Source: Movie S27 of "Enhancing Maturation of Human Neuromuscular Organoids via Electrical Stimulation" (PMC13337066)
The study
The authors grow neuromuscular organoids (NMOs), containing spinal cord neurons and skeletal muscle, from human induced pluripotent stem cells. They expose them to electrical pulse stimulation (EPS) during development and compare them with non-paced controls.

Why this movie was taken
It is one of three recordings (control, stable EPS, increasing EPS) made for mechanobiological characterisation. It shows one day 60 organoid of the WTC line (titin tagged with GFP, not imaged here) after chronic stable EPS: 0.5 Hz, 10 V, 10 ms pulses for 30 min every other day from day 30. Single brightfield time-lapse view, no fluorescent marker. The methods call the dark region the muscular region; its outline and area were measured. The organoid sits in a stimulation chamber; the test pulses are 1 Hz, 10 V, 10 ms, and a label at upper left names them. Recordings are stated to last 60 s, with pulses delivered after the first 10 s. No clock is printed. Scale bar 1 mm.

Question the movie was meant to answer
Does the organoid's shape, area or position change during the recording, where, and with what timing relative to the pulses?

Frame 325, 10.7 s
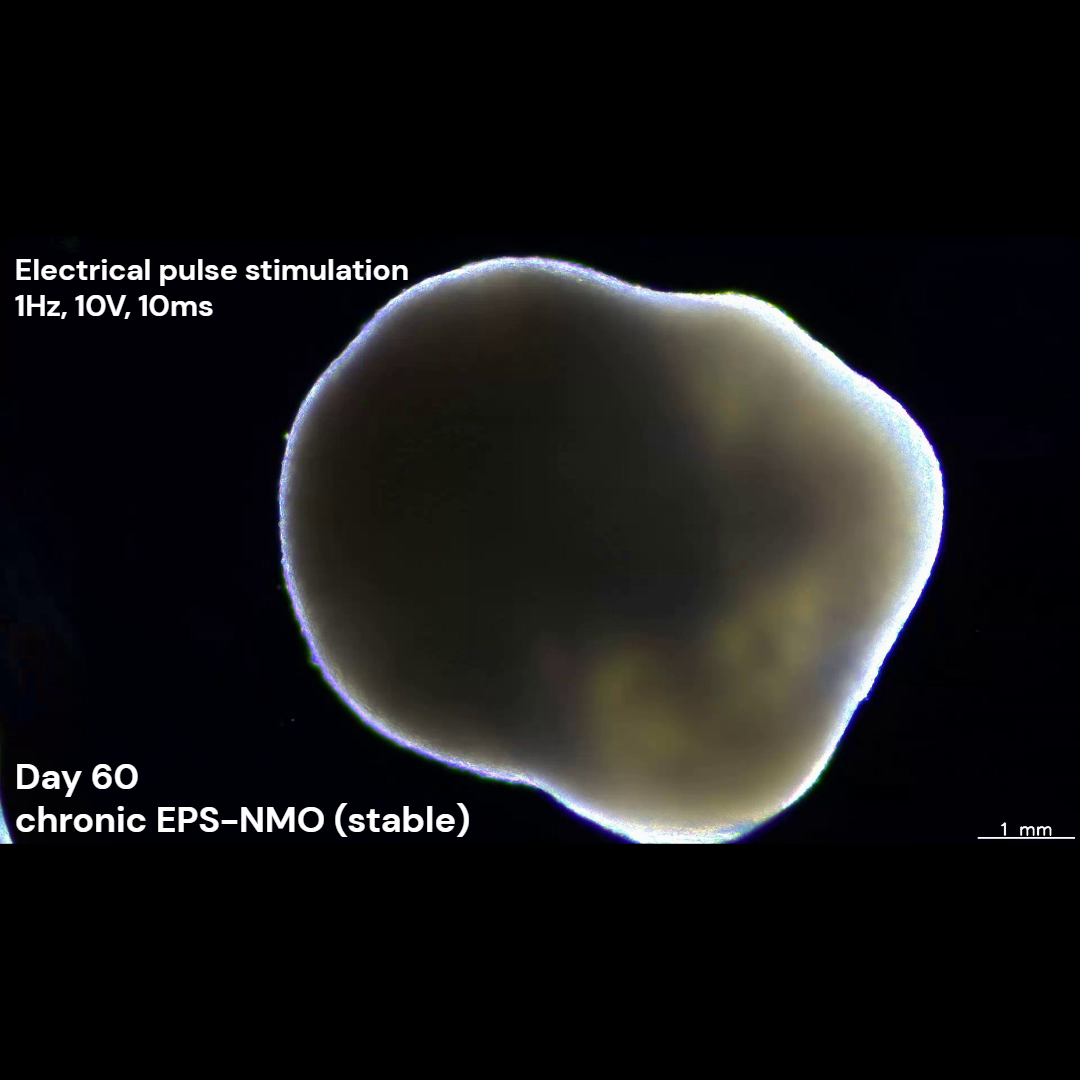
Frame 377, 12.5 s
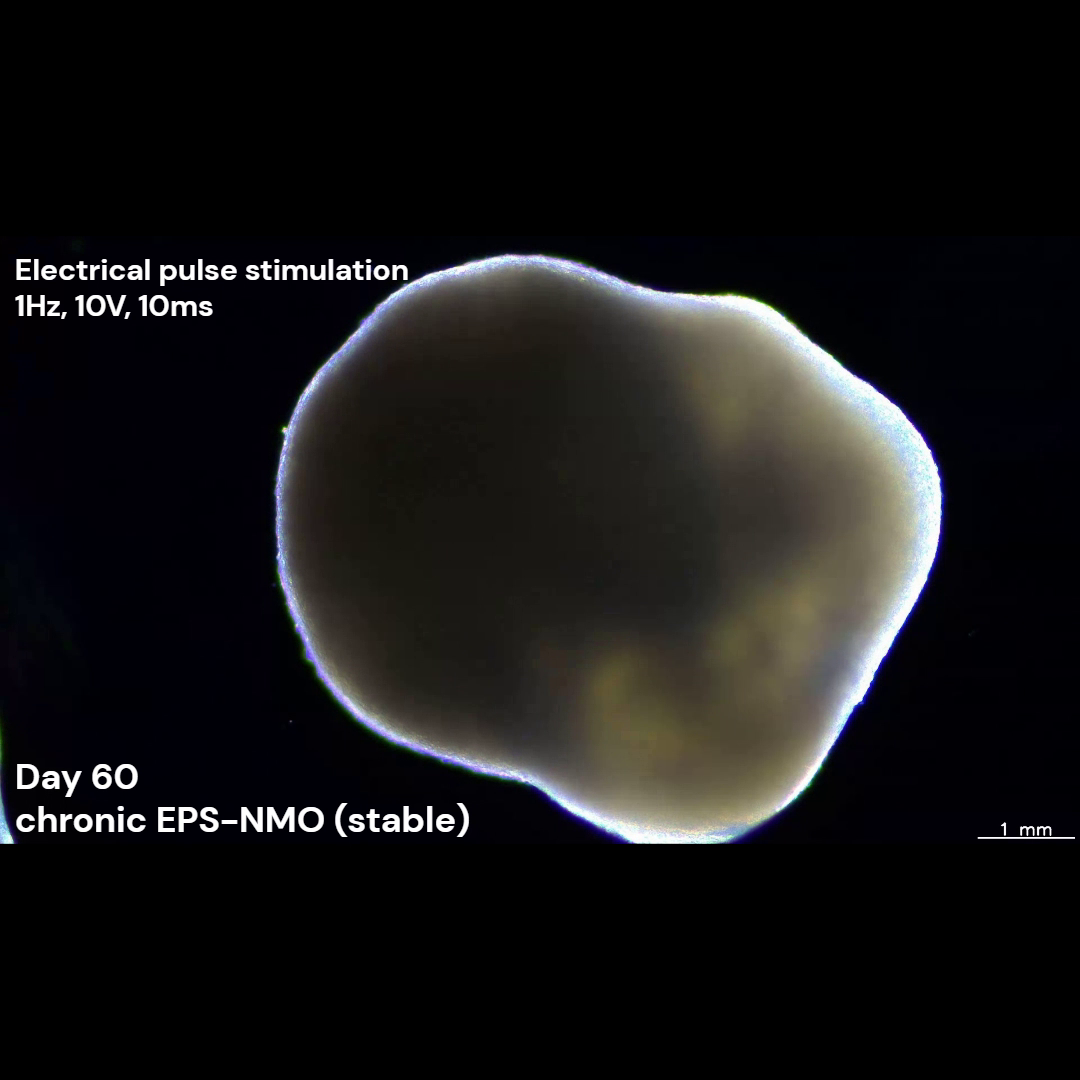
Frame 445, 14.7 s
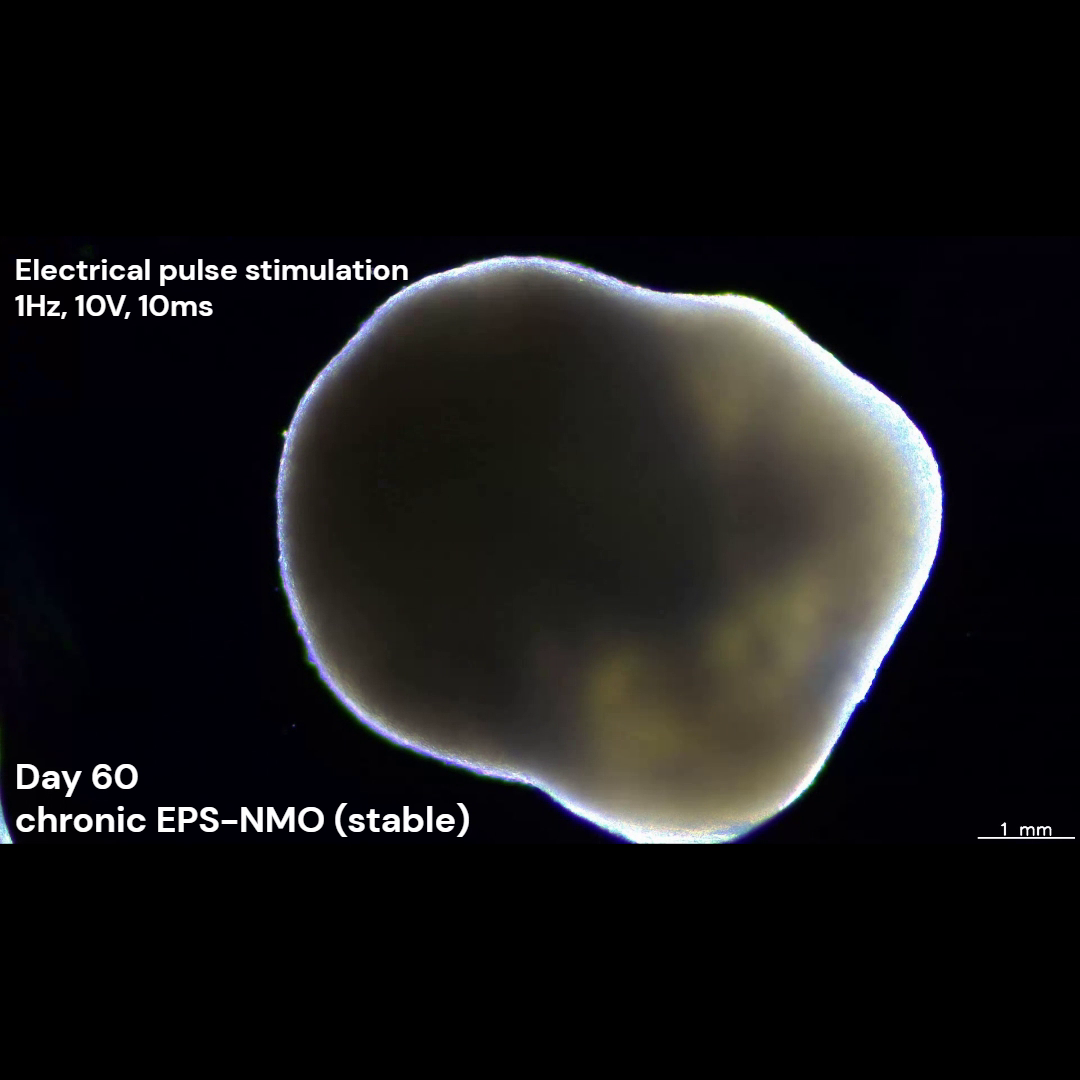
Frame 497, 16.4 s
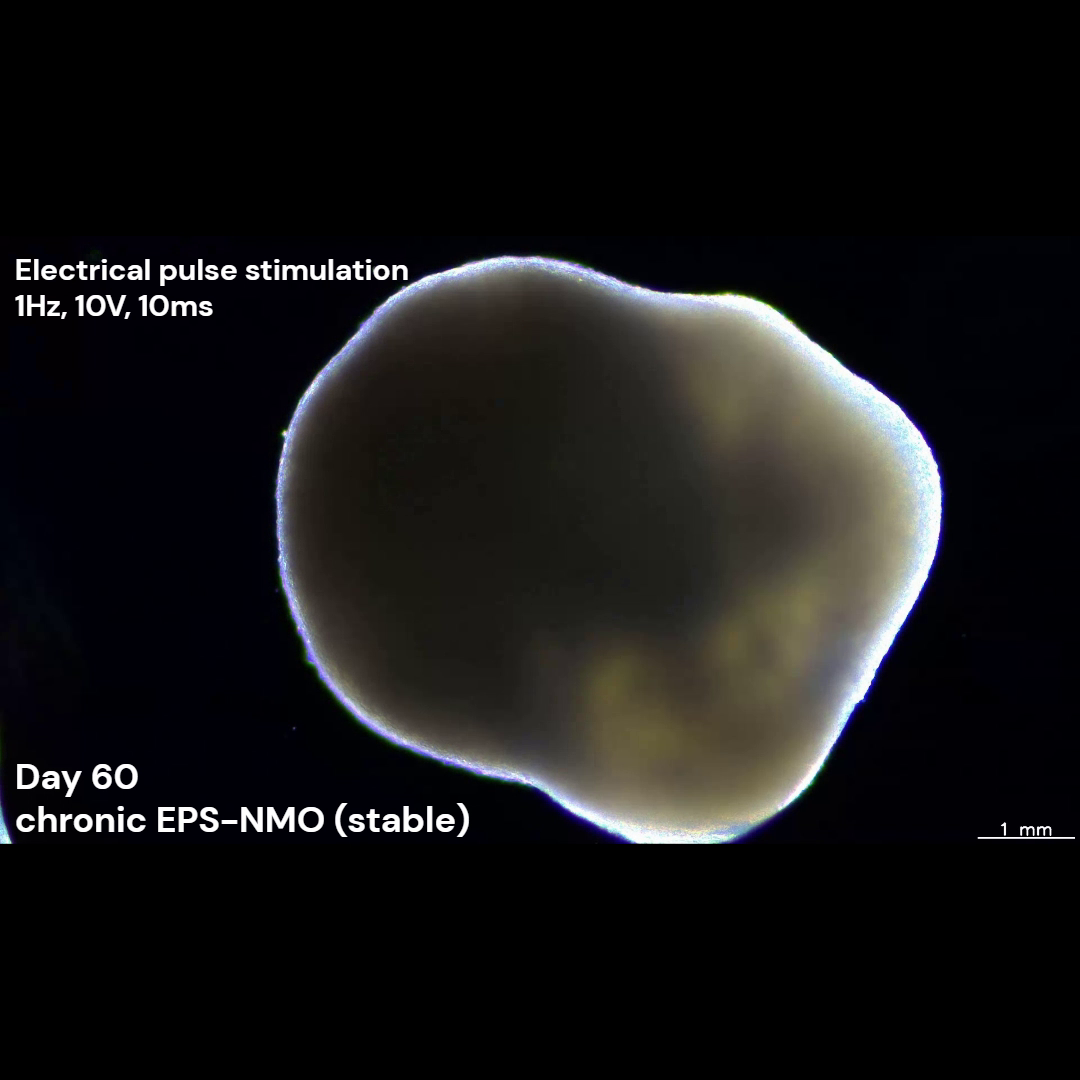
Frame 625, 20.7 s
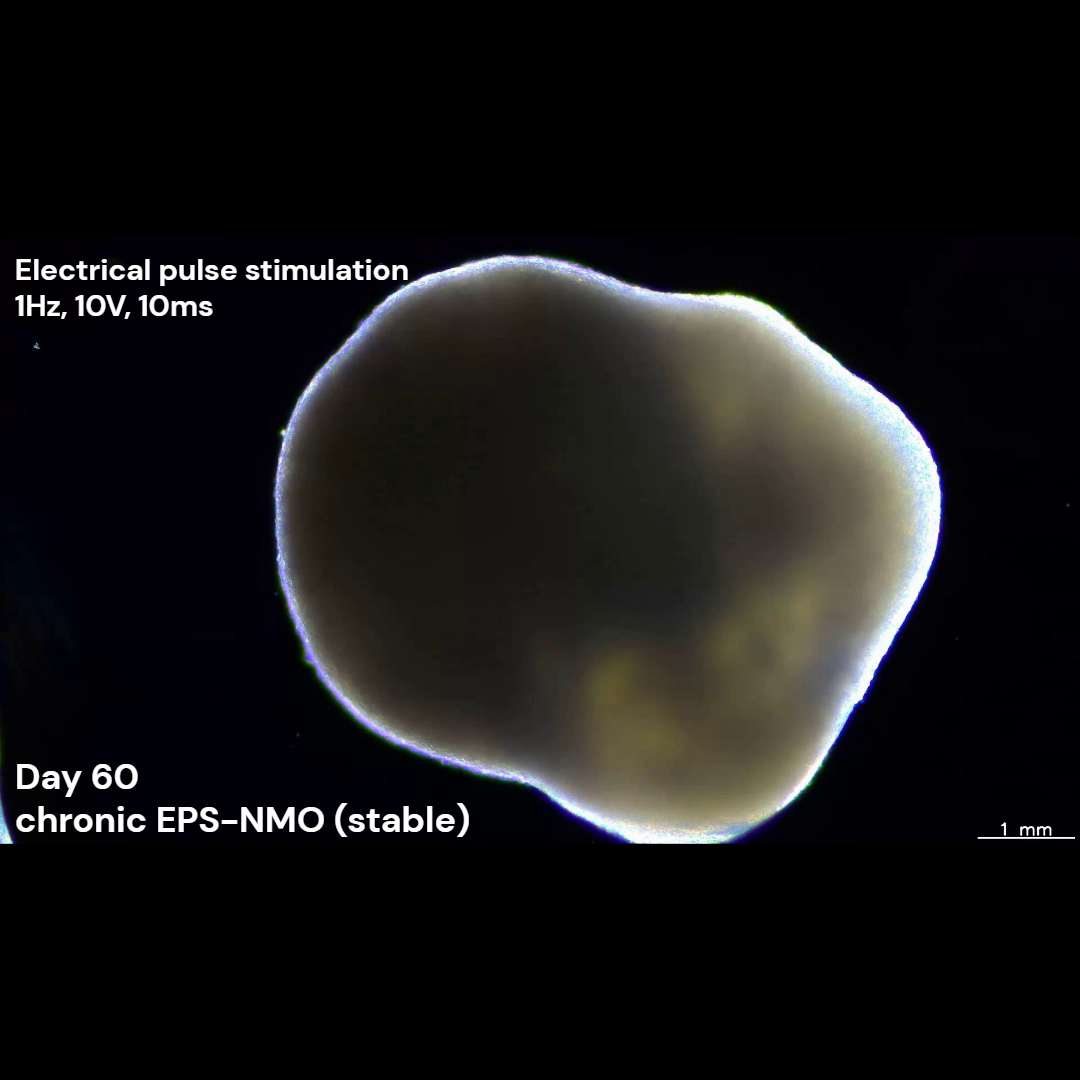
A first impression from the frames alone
The response rhythm is not constant: about 0.9 s per sway in the first 10 s of pulsing, then about 1.0 s. The overall mean interval of about 1.0 s hides a drift. The ten intervals between the sways near 11.8 s and 20.9 s average about 0.91 s (about 0.88 s between 15.6 and 20.9 s). The ten from 20.9 to 30.9 s average about 1.00 s, and later groups average 1.00 to 1.02 s. Onsets were read to about 0.1 s, so the early group differs by far more than reading error: the accumulated lead is close to one whole cycle. A change in excitation-contraction latency is tens of milliseconds at most and cannot supply this. Either the delivered pulses started faster than the labelled 1 Hz, or the video time base is uneven, or one early sway is an extra, non-evoked beat. The last would be biologically new (an after-discharge or spontaneous twitch in newly activated tissue). The first two would affect any frequency or kinetic measurement made from this movie.

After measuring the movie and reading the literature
Early fast beats probably reflect uneven timing, not biology
One pulsed nerve-muscle organoid seems to beat about 12% too fast for seven beats, but a neighbouring object in the same view keeps the same time and one of the sister recordings clearly shows a similar lapse in two organoids at once, so uneven video or pulse timing is more likely than new tissue behaviour, although which of the two was not settled.

A muscle-bearing organoid given one pulse per second should twitch once per second. The first reader noticed that in Movie S27 the twitches run ahead early and gain about one beat. In substance that is right. The left margin shows 50 clean sways and the right margin matches. But the rhythm is not fast for the first 10 s: four normal intervals are followed by seven short ones from 14.8 s, averaging 0.889 s, and then by intervals near 1.01 s.

The cause is untested. Original timestamps, skipped frames and the trigger log were not available, and an indirect test of the video clock came out against it: single beats were not compressed by the expected 13%, although that test sometimes missed a compression we imposed.

What can be narrowed is the list of causes. One extra spontaneous twitch would make one or two odd intervals. Here the lead builds over seven, and deleting the best single beat still leaves errors up to 0.39 s, against a 0.04 s spread for one short fast episode.

Tissue or clock? In both movies where a second body was tracked, it kept time with the main organoid, moving in the opposite direction. Beat amplitudes of the two bodies were almost unrelated (correlation 0.06 and 0.24, against 0.92 for two margins of one organoid), so simple dragging is unlikely. Against this, the S27 corner object ran differently for about three beats at 12-14.5 s. S28 repeats a fast stretch, 0.923 s over seven beats, at another time. S26 is doubtful, and S7, with the same pulse settings, is near-steady. So the repeat count is one clear case in five movies opened, with two of the five not testable.

I therefore favour a clock common to everything in view, at about 88%, divided between video timing (50%) and pulse delivery (38%). The preference for video rests on the inference that a programmed stimulator should not wander; the steeper S27 recoveries fit it, the uncompressed beats do not. A tissue rhythm that escapes pacing remains possible at about 10%; S27 does show a weak 0.97 Hz ripple before pulsing.

The passages read in the paper call these responses reproducible and derive strain and relaxation time, without giving beat intervals or frame timing. Its plots could not be viewed. If the video clock is at fault, relaxation times fitted within this stretch would be off by roughly 12%; whether any published value used such a stretch is unknown. Only these recordings are covered. The practical step is to read the original timestamps.

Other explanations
1) Pulses really delivered faster for a time (about 38%). For: shared between bodies; beat shape not visibly compressed. Against: programmed stimulator labelled 1 Hz; S7 near-steady. No trigger log. 
2) Tissue escapes the pulses or after-discharges (about 10%). For: a weak pre-pulse ripple near 0.97 Hz, 0.06-0.09 px, in S27 only; a leftward step of about 1 px near 14.7 s as the episode starts; poor locking of the corner object at 12-14.5 s. Against: phase locking of separate bodies in S27 and S28 with uncorrelated amplitudes. Passive coupling is made less likely, not excluded. 
3) One extra non-evoked beat (about 1%). Against: gradual lead; no single deletion restores a constant period. 
4) Reading error (below 1%). Against: independent margins agree to a few hundredths of a second for nearly all beats. 
5) Latency change: cannot supply a lead of about one second (inference from known latencies).

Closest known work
Nearest opened paper: PMC13337066, the source itself (passages only): same movies and pulses, strain and tau reported, rhythm not reported in the passages read. What is left as new is only the timing irregularity of S27 and S28, most likely technical. Not opened, search abstracts only: PMC10108745 (video frame rate affects measured flight time in jumps) and PMC13765927 (undocumented frame timing limits video measurement); neither concerns tissue. Searches 27-30, 33 and 34 showed no report of a transient faster-than-pacing rhythm in organoids; they match titles and abstracts only, so absence is weak evidence.

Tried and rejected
Drifting particles as an independent clock: speed ratio 1.03, SD 0.07, too noisy to separate 1.00 from 1.13. Waveform time scaling: no compression found in S27, but weak; S28 gave fast 1.10, late null 1.02, early null 0.89, positive control 1.07, so no conclusion. Recovery slopes: S27 steeper, S28 between its neighbours. Original file: not in the sandbox. Only every fourth frame is kept, so dropped or duplicated frames could not be counted. S6 gave no usable rhythm. The left margin of S26 was too noisy to confirm its ending.

